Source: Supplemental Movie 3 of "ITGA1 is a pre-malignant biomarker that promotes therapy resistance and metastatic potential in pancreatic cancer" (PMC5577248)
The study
The authors use human pancreatic ductal adenocarcinoma cell lines, reduce ITGA1 with lentiviral shRNA, and test what this does to cell behaviour on plastic and on matrix proteins such as collagen.

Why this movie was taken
It is one of three movies for a single-cell migration assay with transduced PANC1 cells carrying either a scramble control shRNA or one of two ITGA1-targeting shRNAs. The caption and frames do not say which line is shown; from the order of the movies it is probably an ITGA1 shRNA line, but this is not certain. Cells were plated sparsely on collagen (3 µg/mL), left overnight, then imaged for 24 h in HEPES-buffered medium in a sealed plate. The frames look like phase contrast: a single grey-scale field, with no fluorescent marker. There are 144 frames, so about 10 min per frame if they cover the full 24 h. No clock or scale bar is visible.

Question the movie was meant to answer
How do individual cells of this line move on collagen over a day, for comparison with the other lines?

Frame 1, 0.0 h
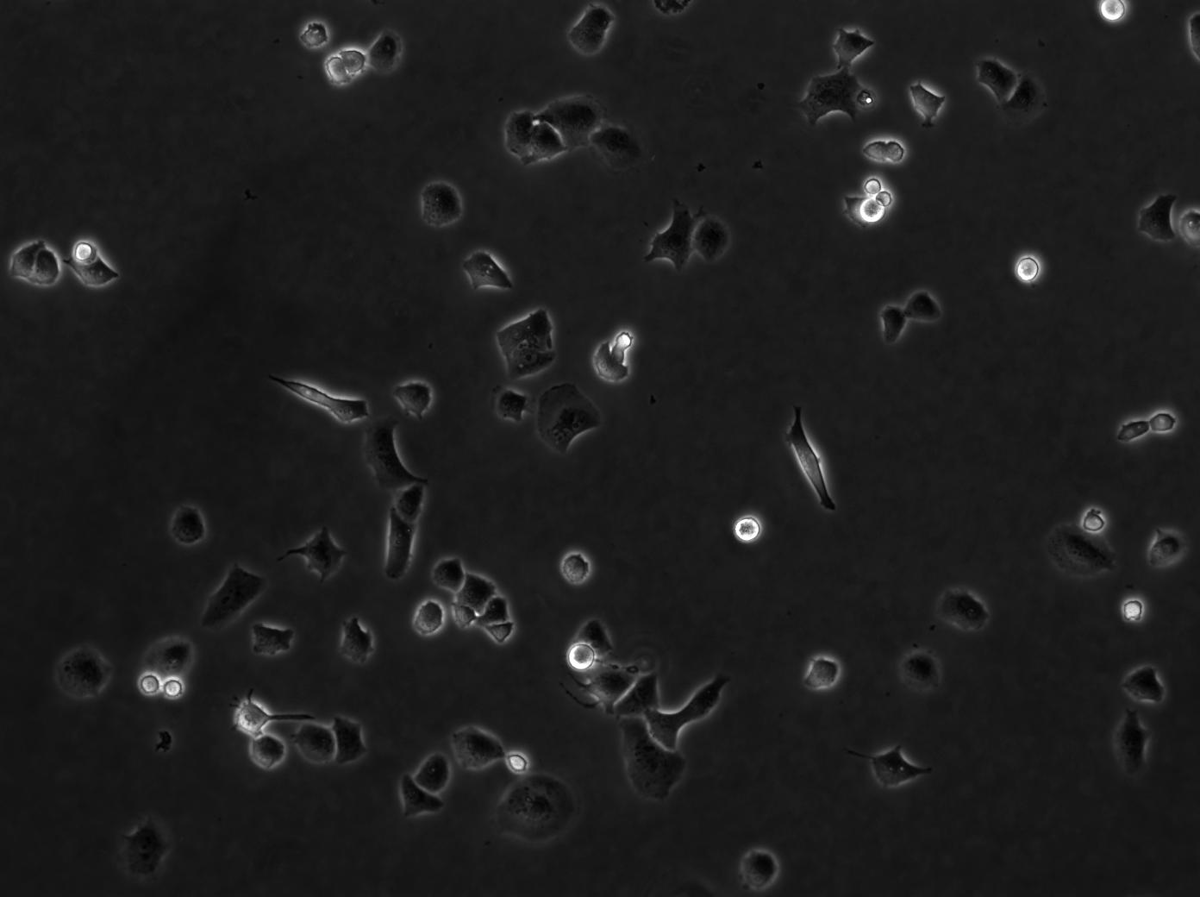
These are PANC1 cells, a pancreatic ductal carcinoma line, sitting on a thin collagen coat that they grip through integrins. ITGA1 pairs with the β1 subunit to form one collagen receptor. In other cells α2β1 also binds collagen, so losing ITGA1 need not abolish adhesion. Ligand-bound integrins link to actin through talin and other adaptors. A crawling cell must build new adhesions beneath an actin-driven protrusion, pull on them with myosin, and release its rear. The assay asks how well single cells complete that cycle. This is probably an ITGA1-depleted line, though nothing in the frame identifies it.

After the overnight plating, most cells have attached and spread to some degree, appearing as thin, dark bodies, so these cells can still adhere to this surface. Their shapes vary widely: some are broad and flat, some are compact, two are strikingly spindle-shaped, and others have pointed corners or thin processes, suggesting tension between discrete adhesions. Many cells are alone, but others touch in pairs and small clusters, where neighbours could constrain movement. A minority are round and phase-bright, so they are tall and weakly spread; they could be mitotic, poorly attached or dying. Shape hints at polarity, but one frame cannot show who is migrating.

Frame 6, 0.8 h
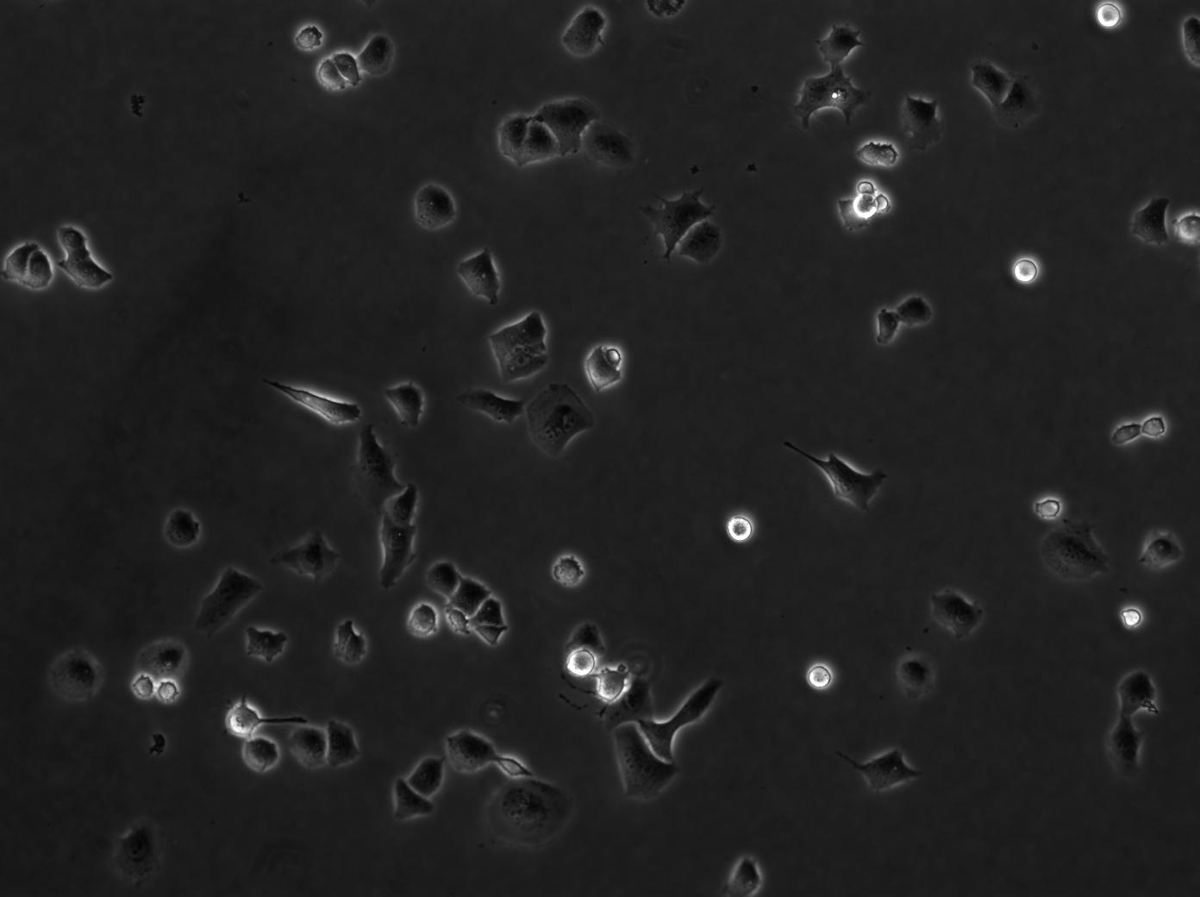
The migration machinery works in at least some of these cells: one of the two spindle cells noted earlier has switched its axis of polarity in under an hour. It first pushes a protrusion out sideways from its flank, which broadens into a new front. Its old lower end then thins and pulls in, while the upper end stays anchored and stretches into a long tail. This probably reflects local Rac-driven actin assembly on new adhesions, with myosin pulling the old ones free.

Elsewhere, several compact or bright cells flatten, such as the round cell in the pair at the far left, and a small cell beside a large flat one elongates away from it. Adhesion is thus still being remodelled after the overnight plating. Conversely, an isolated polygonal cell rounds up within about 20 min and stays round, probably entering mitosis, and a clustered cell contracts later, for reasons still unclear. Most other cells change shape but barely move, so motility is very uneven.

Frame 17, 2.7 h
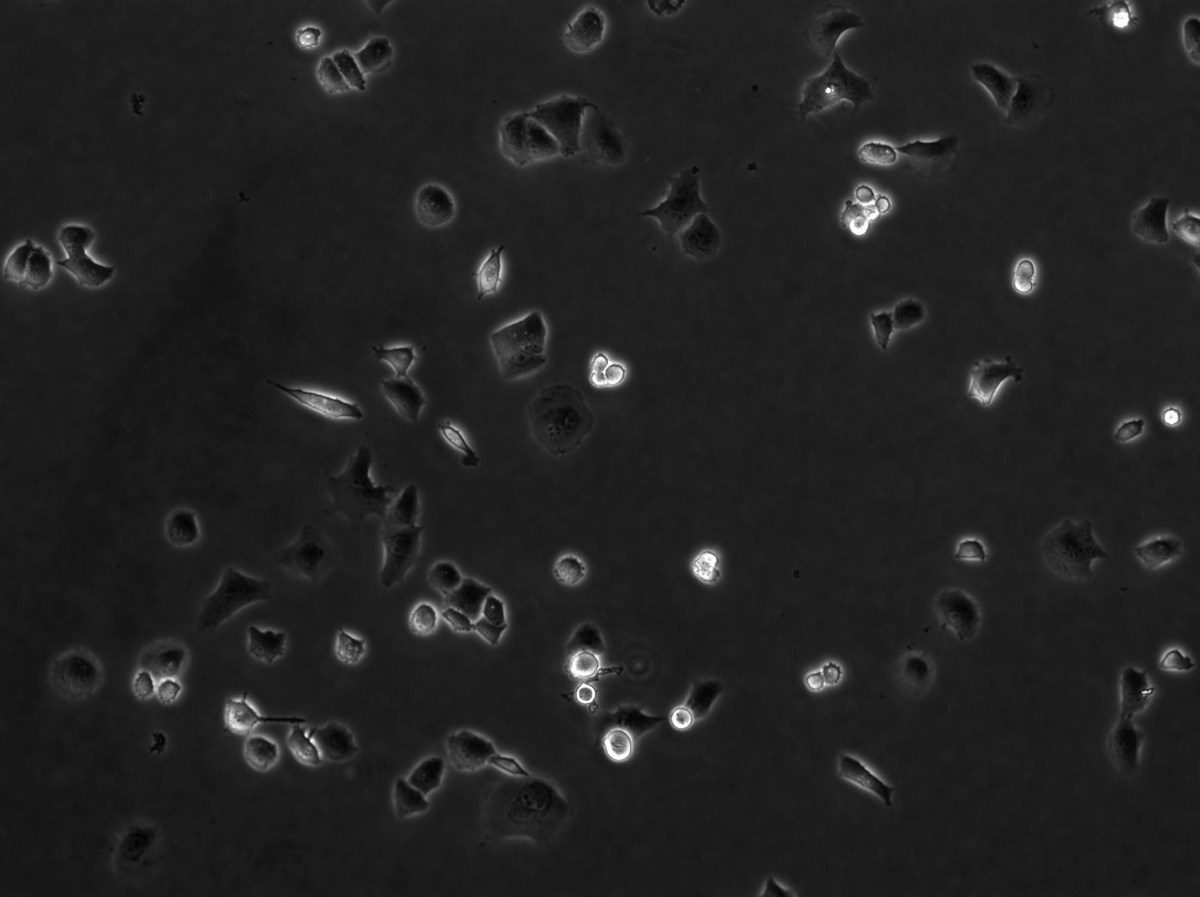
The repolarised spindle cell has now completed a full migration cycle. Its tail stretched thinner until about 1.2 h and was gone by 1.5 h, so rear adhesions probably gave way under myosin tension. The freed cell then kept travelling ahead of its old tail and ends with a broad front and a concave rear. A small cell beside the large flat cell at the right also crawls well clear of it, and the elongating cell noted earlier has left its large neighbour. The other spindle cell hardly moves, so elongation alone does not predict migration.

Division also interrupts crawling: one isolated round cell becomes a clear doublet by 2.0 h, probably two daughters. Another elongates, blebs and becomes irregular; it may be dividing, but death is possible. A broad, flat cell in the lower cluster narrows, then rounds within about 20 min, probably dismantling its adhesions for mitosis.

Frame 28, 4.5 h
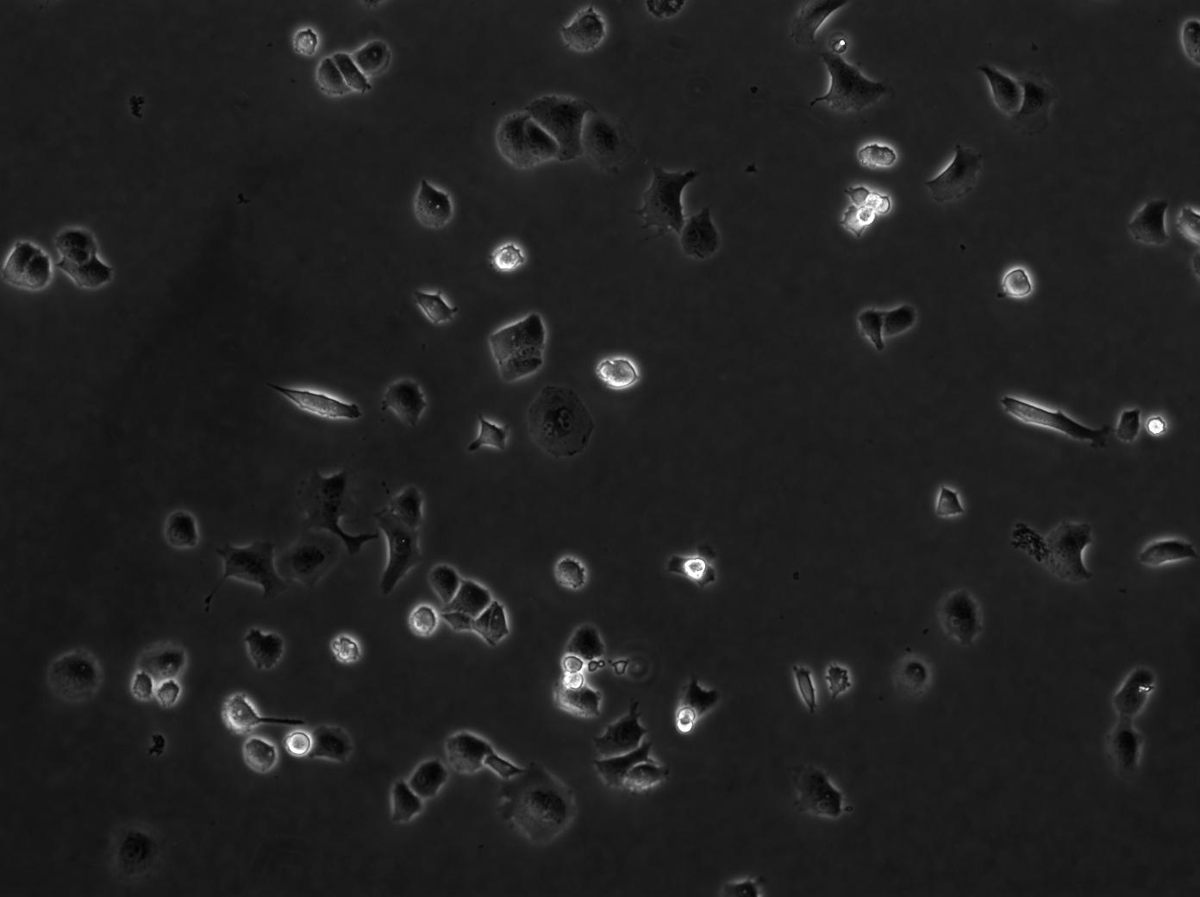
Mitosis, respreading and crawling now run side by side, showing that these cells can rebuild adhesions on this coat quickly. In the lower cluster a round cell splits into two bright bodies between 3.0 and 3.4 h; both daughters are flat by 4.5 h, presumably as new integrin contacts replace those lost at rounding. The isolated doublet seen earlier stays joined by a thin thread until about 3.9 h, then parts, and one daughter becomes a spindle, which strengthens the division reading. A cell near the lower left rounds by 4.2 h, probably entering mitosis.

Among the crawlers, the cell with the concave rear, probably the repolarised one, stretches into a long spindle as its front outpaces its rear. So spindle shape can be a phase of movement, although the other spindle cell still stays put. The small cell at the right keeps moving away from its former neighbour, alternating compact and pointed shapes. The irregular blebbing cell now has thin spread margins around a bright body, so simple death looks less likely.

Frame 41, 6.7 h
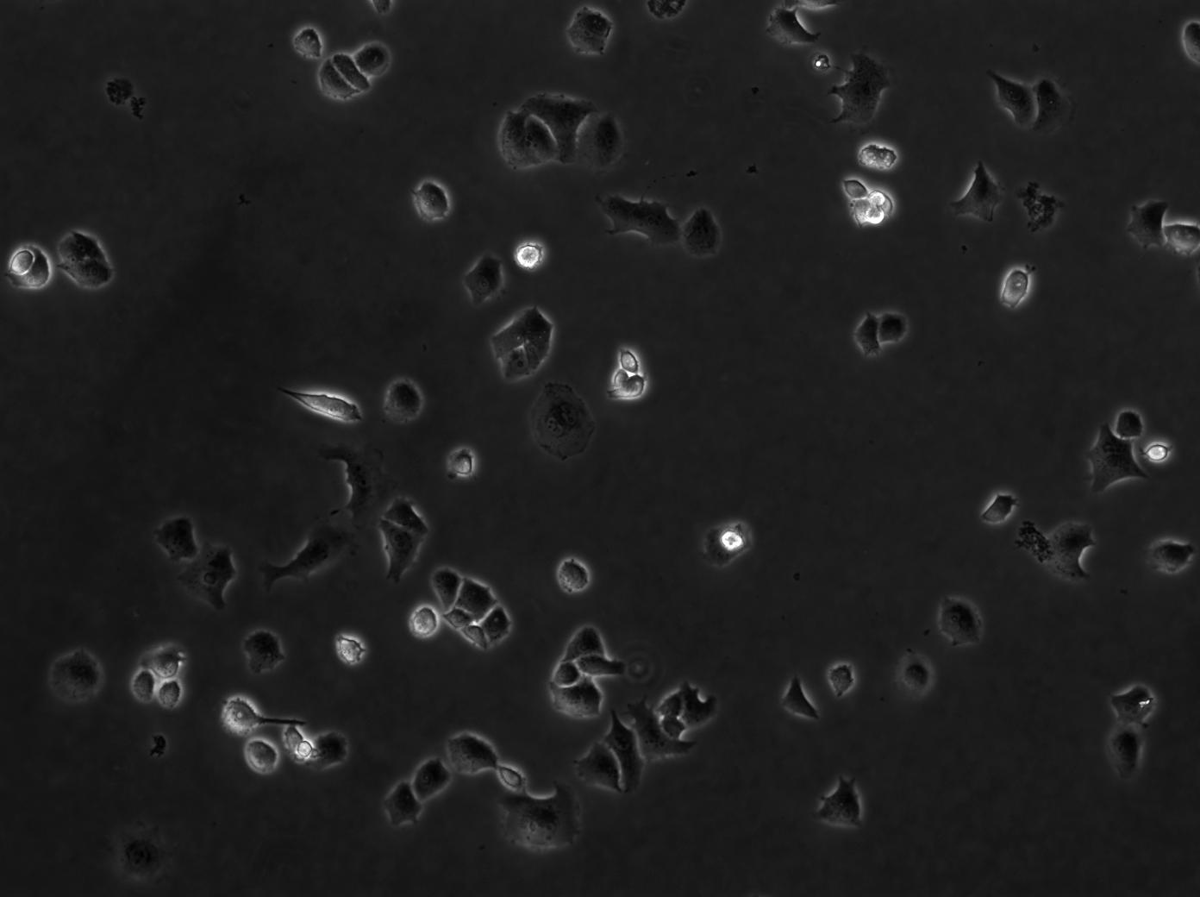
The repolarised spindle cell repeats its earlier cycle, this time slowly stretching and then quickly releasing. By 4.9 h its long rear has pulled in, leaving a broad, pointed cell beside its small neighbour. Rear adhesions probably yielded together under myosin tension. The cell then mostly reshapes in place, perhaps because contact curbs protrusion. The other spindle cell again stays put.

Rounding does not always mean mitosis: the small cell beside the large flat cell is a bright ball at 5.5 to 5.7 h, balls up again at 6.0 h and is spread by 6.2 h as a single cell, so it probably lost and rebuilt adhesions without dividing. The bright oval near it is also no new division: it was already two joined bodies at 2.7 h, which press together at 4.5 to 4.7 h and part again by 4.9 h, the lower one starting to spread. In contrast, the cell that rounded at the lower left by 4.2 h erupts at 5.0 to 5.2 h into a blebbing chain, probably a violent cytokinesis. One of the far-left pair rounds at 6.7 h, perhaps entering mitosis.

In the lower cluster, bright cells flatten into a tight group, while at lower left a cell withdraws its tail and crawls away from its large neighbours.

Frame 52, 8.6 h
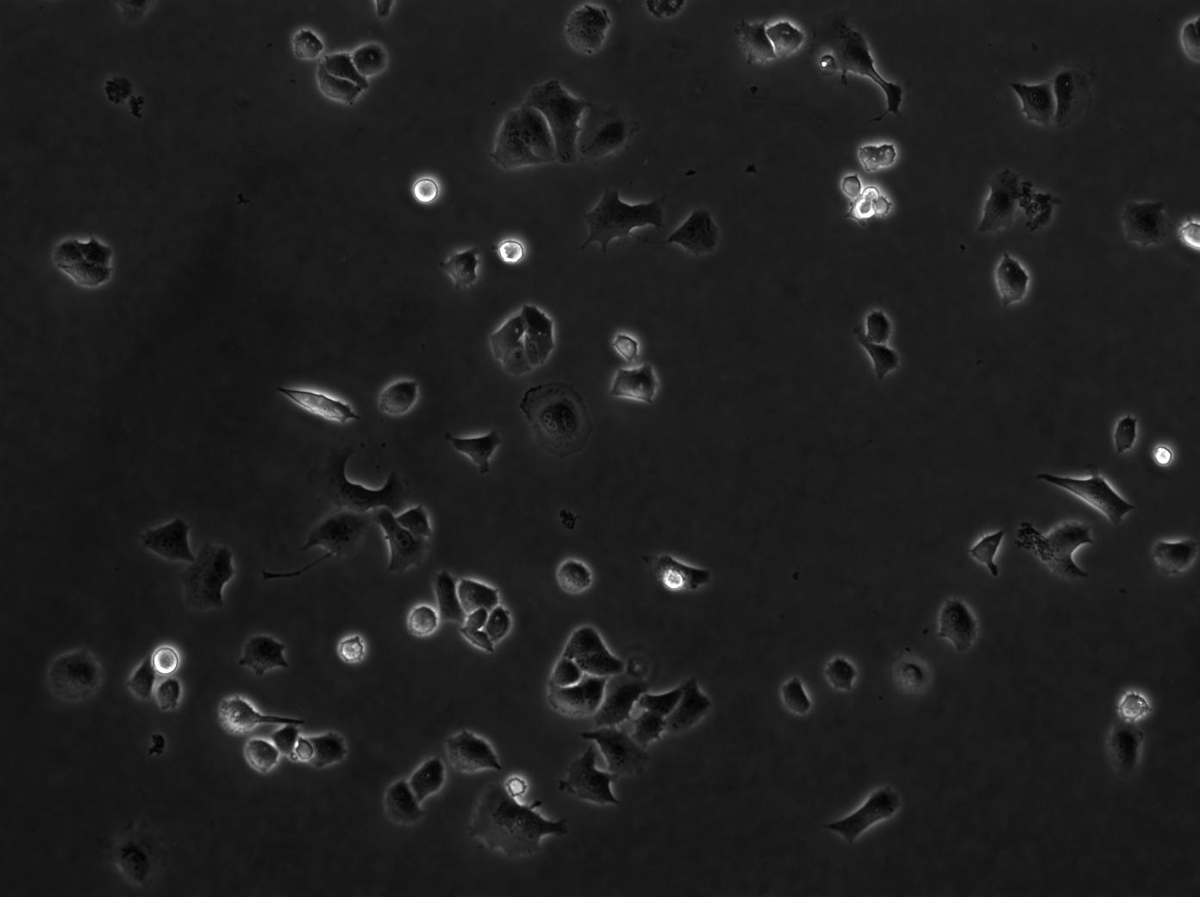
The cells now shift strongly between spread, polarised and rounded states, showing that their adhesions stay reversible. The repolarised spindle cell, broad since its last recoil, gives the clearest polarisation: from about 7.2 h it draws in its corners and becomes a long spindle for a third time, leaving its small neighbours behind. Myosin tension has probably released its lateral adhesions while those at the poles hold. The static spindle cell again stays put.

The upper central pair thins its contact to a strand by 7.9 h and parts by 8.2 h, so this contact did not hold the cells together. Among joined cells near the centre, the lower portion spreads into one polygonal cell while the upper stays narrow.

An isolated cell above rounds by 7.0 h and stays undivided through 8.6 h, compatible with mitosis but unusually long if so. The small cell that balled up in the last interval does so again at 7.2 to 7.4 h and respreads without dividing, so for this cell rounding is a recurrent, non-mitotic state. At the far left, two bright rounded bodies vanish between 7.4 and 7.7 h; they probably detached, although leaving the field is possible.

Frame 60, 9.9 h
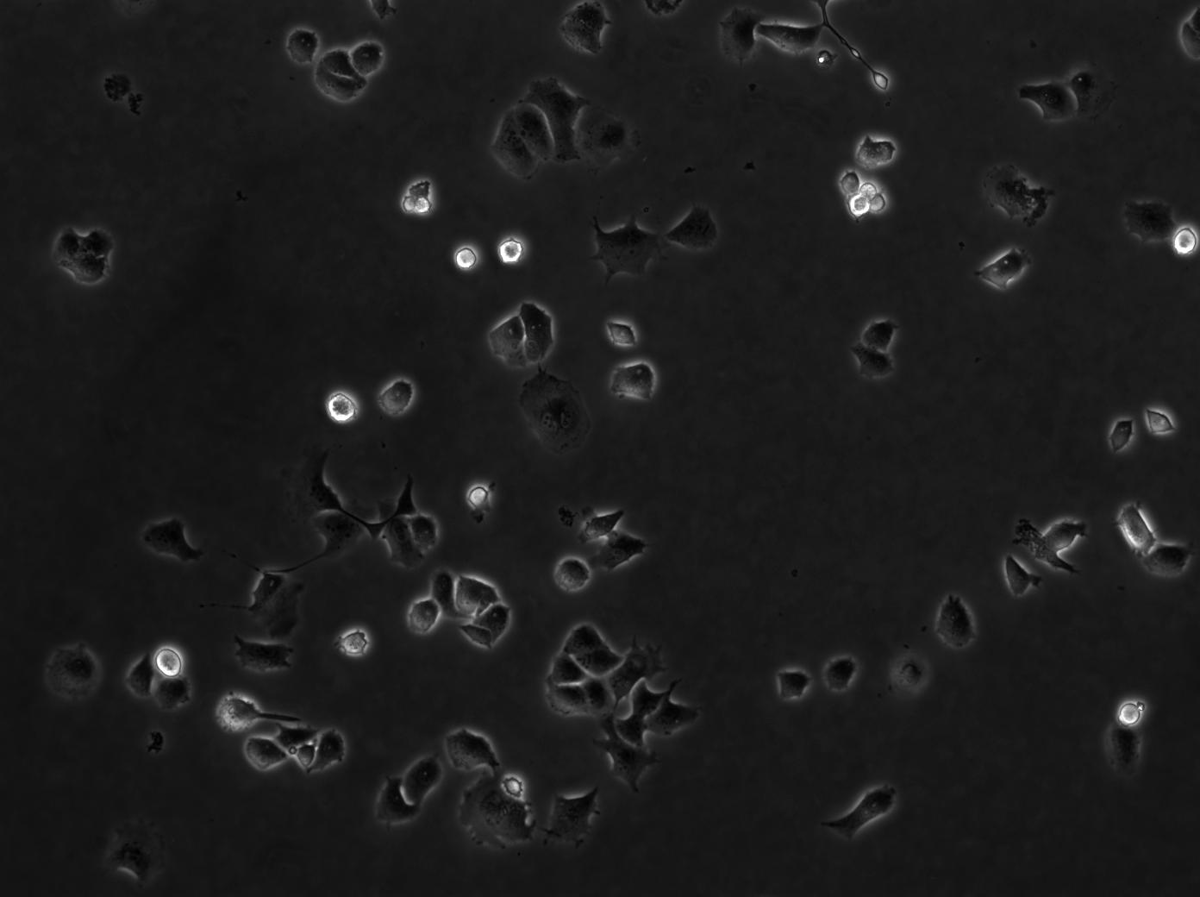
Adhesion turnover now shows in both directions, in rounding and in active crawling. The static spindle cell finally gives up its poles: it shortens from 8.7 h and is a ball by 9.7 h, probably entering mitosis, though simple detachment is possible. A flat cell above rounds between 9.4 and 9.7 h. The isolated cell that stayed round from 7.0 h breaks into joined bodies by 9.2 h, so a prolonged mitosis looks likelier; because there may be three bodies, abnormal division or fragmentation remains possible.

Meanwhile, the crescent cell stretches between separated anchorages, its middle thinning to a strand, probably as myosin tension concentrates along its concave edge. At the top, a cell body leaves the field, trailing a long tail whose tip still holds. The polarised cell at the right crawls to a neighbour while contracting, and another leaves the lower cluster. Two round cells respread, one becoming a small diamond near the right edge, so rounding remains reversible.

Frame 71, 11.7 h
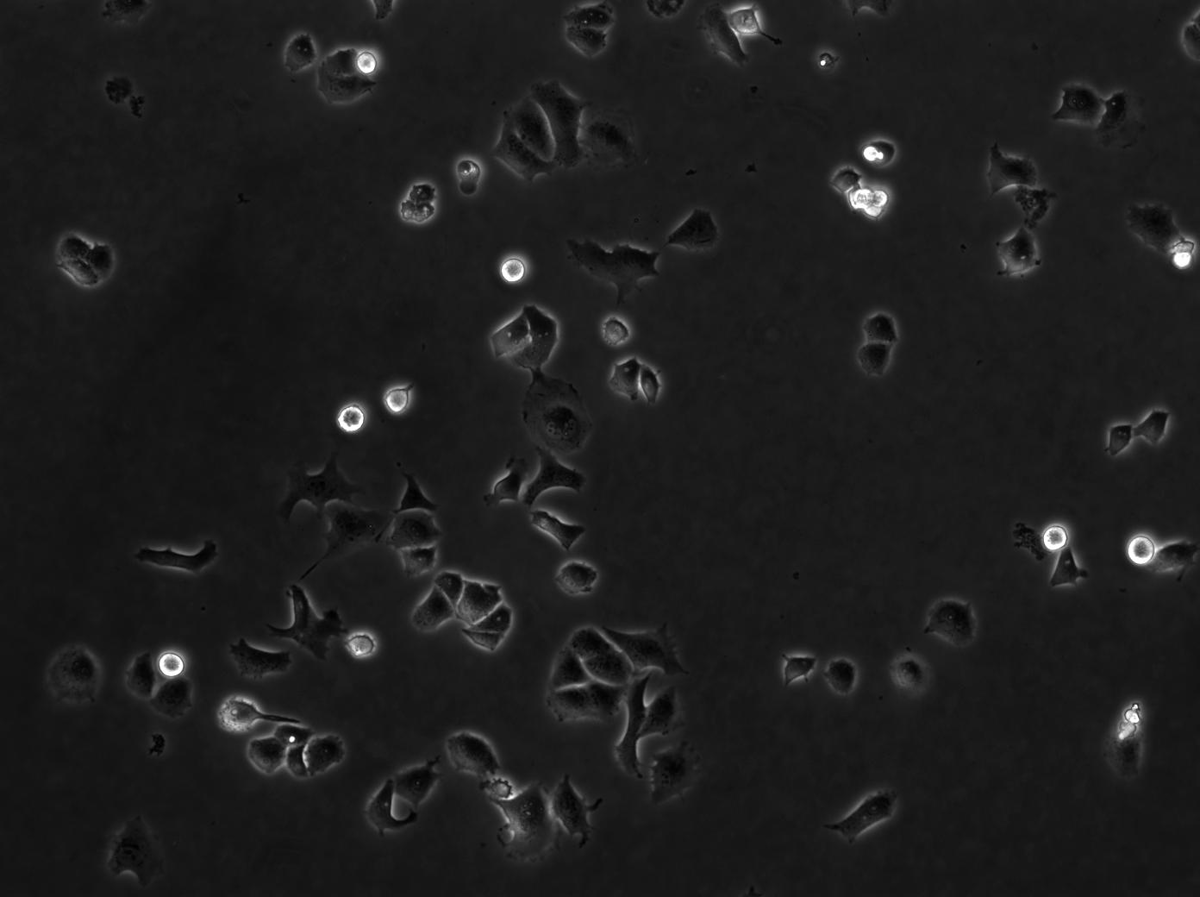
Single cells keep pulling free and crawling here, and one cell probably dies. The crescent cell's left body lets go of its concave edge by 10.4 h, and the strand is lost between 10.9 and 11.2 h, probably under myosin tension. The left body, which carries the only nucleus I can see, spreads into a star; the right horn stays behind as a thin dark triangle on its own anchorage, probably a stranded part of the same cell. At the top, the trailing tail releases between 10.7 and 11.1 h. Near the centre, two neighbours and a respreading bright cell crawl to the large flat cell, one touching it by 11.7 h.

One isolated ball loses its phase brightness from 10.5 h, puts out a smooth dark blister by 11.1 h and drifts toward the upper cluster as a dim, granular body. A dense cell turning pale beside a blister suggests that its membrane failed, so this travel is probably passive. At the right, the large flat cell and then the repolarised spindle cell round by 10.2 and 10.4 h and stay round, compatible with mitosis; the clearest crawler so far has thus stopped. At lower right, a round body becomes irregular bright pieces, which division, blebbing or death could explain.

